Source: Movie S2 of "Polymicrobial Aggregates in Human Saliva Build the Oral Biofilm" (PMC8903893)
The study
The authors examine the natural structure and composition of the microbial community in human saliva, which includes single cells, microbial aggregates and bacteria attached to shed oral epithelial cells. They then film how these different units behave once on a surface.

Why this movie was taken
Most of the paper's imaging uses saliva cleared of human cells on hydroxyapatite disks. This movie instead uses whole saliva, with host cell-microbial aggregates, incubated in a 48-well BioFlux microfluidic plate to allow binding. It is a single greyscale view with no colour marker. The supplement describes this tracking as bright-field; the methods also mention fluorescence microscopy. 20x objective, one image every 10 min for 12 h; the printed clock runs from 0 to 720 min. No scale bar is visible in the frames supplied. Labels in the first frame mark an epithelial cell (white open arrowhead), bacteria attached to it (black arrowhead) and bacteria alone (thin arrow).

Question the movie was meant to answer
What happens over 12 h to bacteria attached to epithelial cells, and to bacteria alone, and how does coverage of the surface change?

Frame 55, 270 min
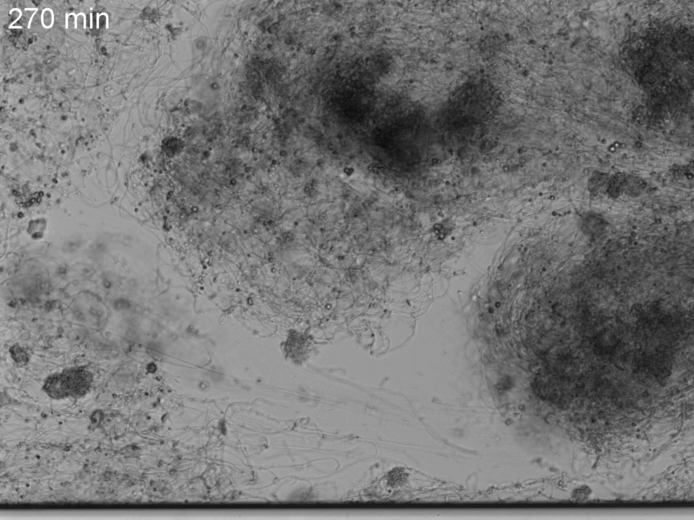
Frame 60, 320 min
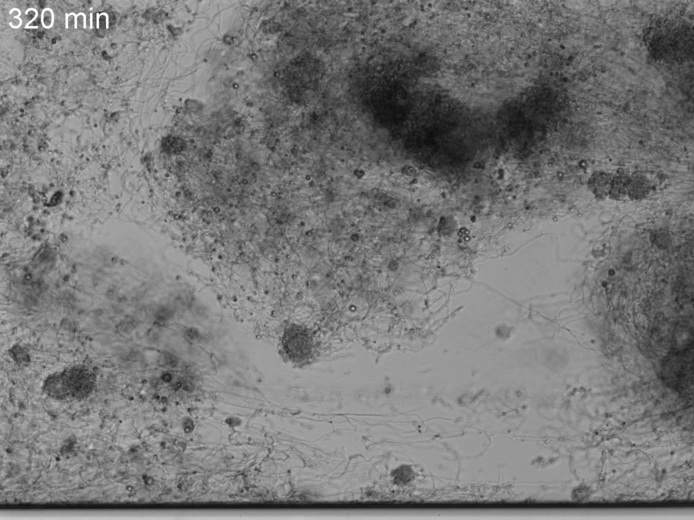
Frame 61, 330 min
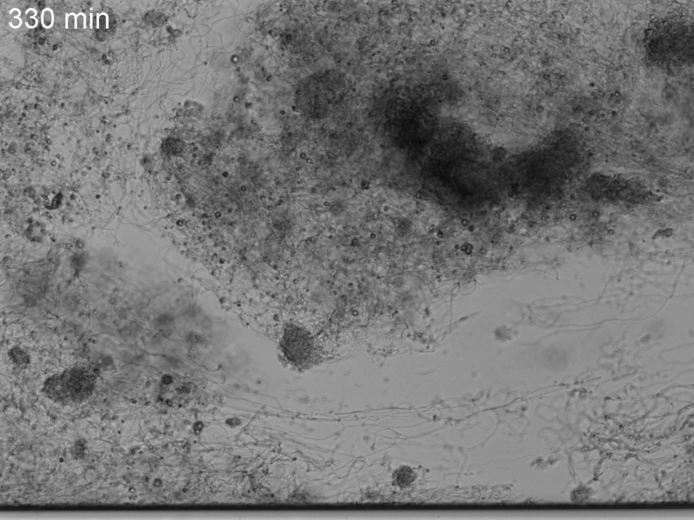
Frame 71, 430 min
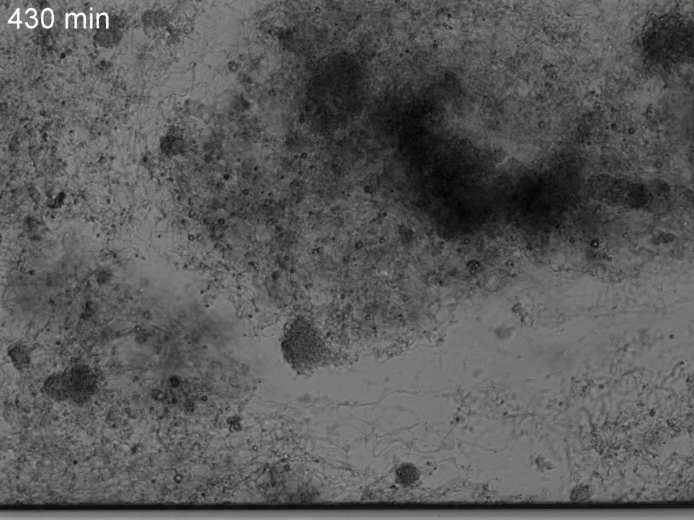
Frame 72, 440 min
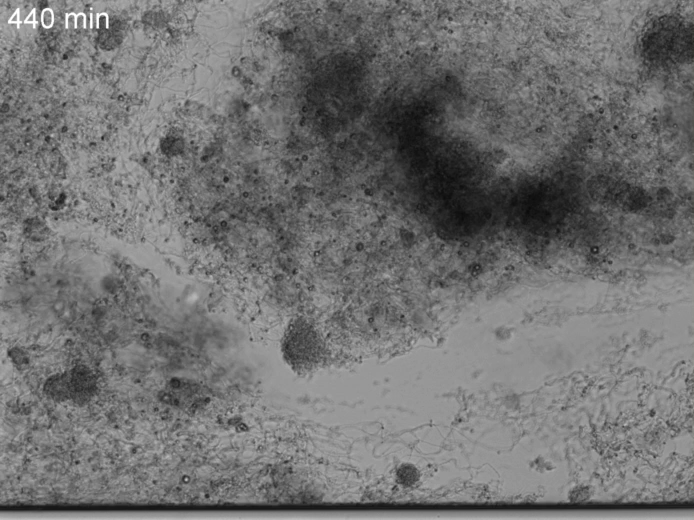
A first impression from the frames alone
Compact microcolonies sit where the surviving mat is pinned, and may act as anchor pegs. Seen: once the upper mat meets the compact microcolony that arose on the open floor, its edge converges on it as a sharp corner. That corner stays put to 720 min while the interior deforms. A second compact dark node on the upstream margin also keeps its place from about 230 min to the end. The lower mat shows no comparable fixed node at its front, and it slid away. Inference: firmly held microcolonies founded by small units may stabilise weakly anchored filament mats, so bacteria alone could decide whether a host-borne mat survives. The alternative is that the mat simply stopped spreading where it met an obstacle.

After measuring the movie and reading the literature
Mat corner settles on a fixed microcolony
In one movie, a spreading mat of mouth bacteria forms a lasting corner where it meets a small clump fixed to the floor, but the mat around that clump shifted as much as the rest did, so the movie gives no sign that the clump kept the mat from being washed away.

When a mat of filaments spreads from a shed epithelial cell under flow, what decides whether it stays? The first reader saw that the surviving mat comes to a corner on a compact clump and suggested that such clumps peg it down. The decisive tests, removing a node or comparing many mats, cannot be run here: there is one kept mat, one lost mat, and one clump founded on open floor. The test that can be run went against the idea.

The corner is real. The clump sat on open floor long before the mat arrived. Filaments reached it at frames 51-54, and it remained the corner to the end, moving a few pixels. The upstream node also kept its place. Wall jitter is 1-3 px.

If a clump pegs the mat, mat near it should move less. When the mat shifted at frames 61-66, this held around the upstream node: displacement rose with distance (Spearman 0.66 within 100 px; median 1.4 px beside it). Around the floor-born clump it did not (-0.15; median 8.0 px), nor at five control points. So 1 of 2 nodes shows local restraint, and by eye that one continues from a dark mark on the corner of the epithelial cell, not from bacteria alone. Displacement also rises downstream across the mat, so node, host cell and upstream edge cannot be separated.

Other results weaken the idea. From frame 66 to 73 the whole mat moved only 1-2 px, and margin without nodes later stayed as steady. From 73 to 100 patches at the nodes moved 5.5 and 8.4 px, no less than most of the mat. The lost mat had a dark structure at its front that stayed within about 7 px for frames 44-52, then slid about 100 px; it may be cell remnant. In the idea's favour, the clump itself moved less than nearby mat, but a fixed clump that mat slides past is not a peg.

A simpler difference came first. Within 10 min the lower epithelial cell slid (+22,+16) px and turned about 24 degrees, while the upper moved about 2 px. I infer that hold at the host cell may explain the pair better; that is untested.

The paper describes merging of growing units, checks that buccal cells stay attached and plots coverage only; I found no mention of pinning. Colony fronts pinned at obstacles are known. What is left is one modest example under flow.

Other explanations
1. Small microcolonies founded by bacteria alone act as pegs that saved the mat (about 7%).
For: the apex node keeps its place and becomes the corner.
Against: no local gradient around it; 0 of 1 floor-born nodes shows restraint; the lost mat also had a fixed front structure, of uncertain nature.

2. Host-cell or upstream anchoring decided survival (about 45%, overlapping the best explanation).
For: lower cell slipped and turned in the first 10 min, upper did not; the upstream zone is least mobile.
Against: the lower mat's front then held for about 80 min, frames 44-52; the cells are hidden later; one pair only.

3. Obstacle stop or growth stall (about 40%, overlapping).
For: the whole mat quiets at frames 66-73; the paper's coverage curve flattens from about 250 min.
Against: alone it does not explain why the corner lies on the clump.

4. Coincidence or display artefact (about 5%). Against: the corner holds for over 6 h with jitter of a few px.

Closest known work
Nearest: PMC6513619 (opened, passages): fronts of microbial colonies on rough surfaces are locally pinned, slowed or stopped by obstacles. Same: a front held at a local feature. Different: no flow, and the obstacle is not a living microcolony. What is left as new is only a single example of a front corner at a living clump under flow.

PMC8903893 (opened, passages): same movie; reports engulfing and merging; nothing found about pinning or anchoring.

PMC11735801 (opened, passages): B. subtilis in laminar flow forms leaning-pillar microcolonies, and sheets extend from small contact points with the floor. Same: biofilm held at limited contacts under shear. Different: species, shear, days not hours, no test of retention by a neighbouring colony.

PMC7823598 (search for "anchor" returned only the abstract): adhesion patterns anchoring B. subtilis colonies to agar; no flow.

PMC4422691, PMC6637047: seen in search only, not opened.

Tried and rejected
Texture-mask segmentation filled the frame and was discarded. The column edge trace is biased outward and breaks where it meets other texture; used only for constancy away from the node. Margin tracks in frames 53-58 with forward-backward error of 6-23 px or very low correlation were not used. The first plain tracker lost the lower cell (correlation 0.26); replaced by rotation-tolerant matching. The floor spot uncovered when the lower mat left was considered as a clump that failed to hold it; it cannot be followed under the mat, so it is only a position reference. An isolated wall node also drifts about 5 px in x in frames 61-66, so a shift of that size in the apex node cannot be read as mat pull. Removal or loading of nodes, and a many-field comparison, cannot be done with this material.

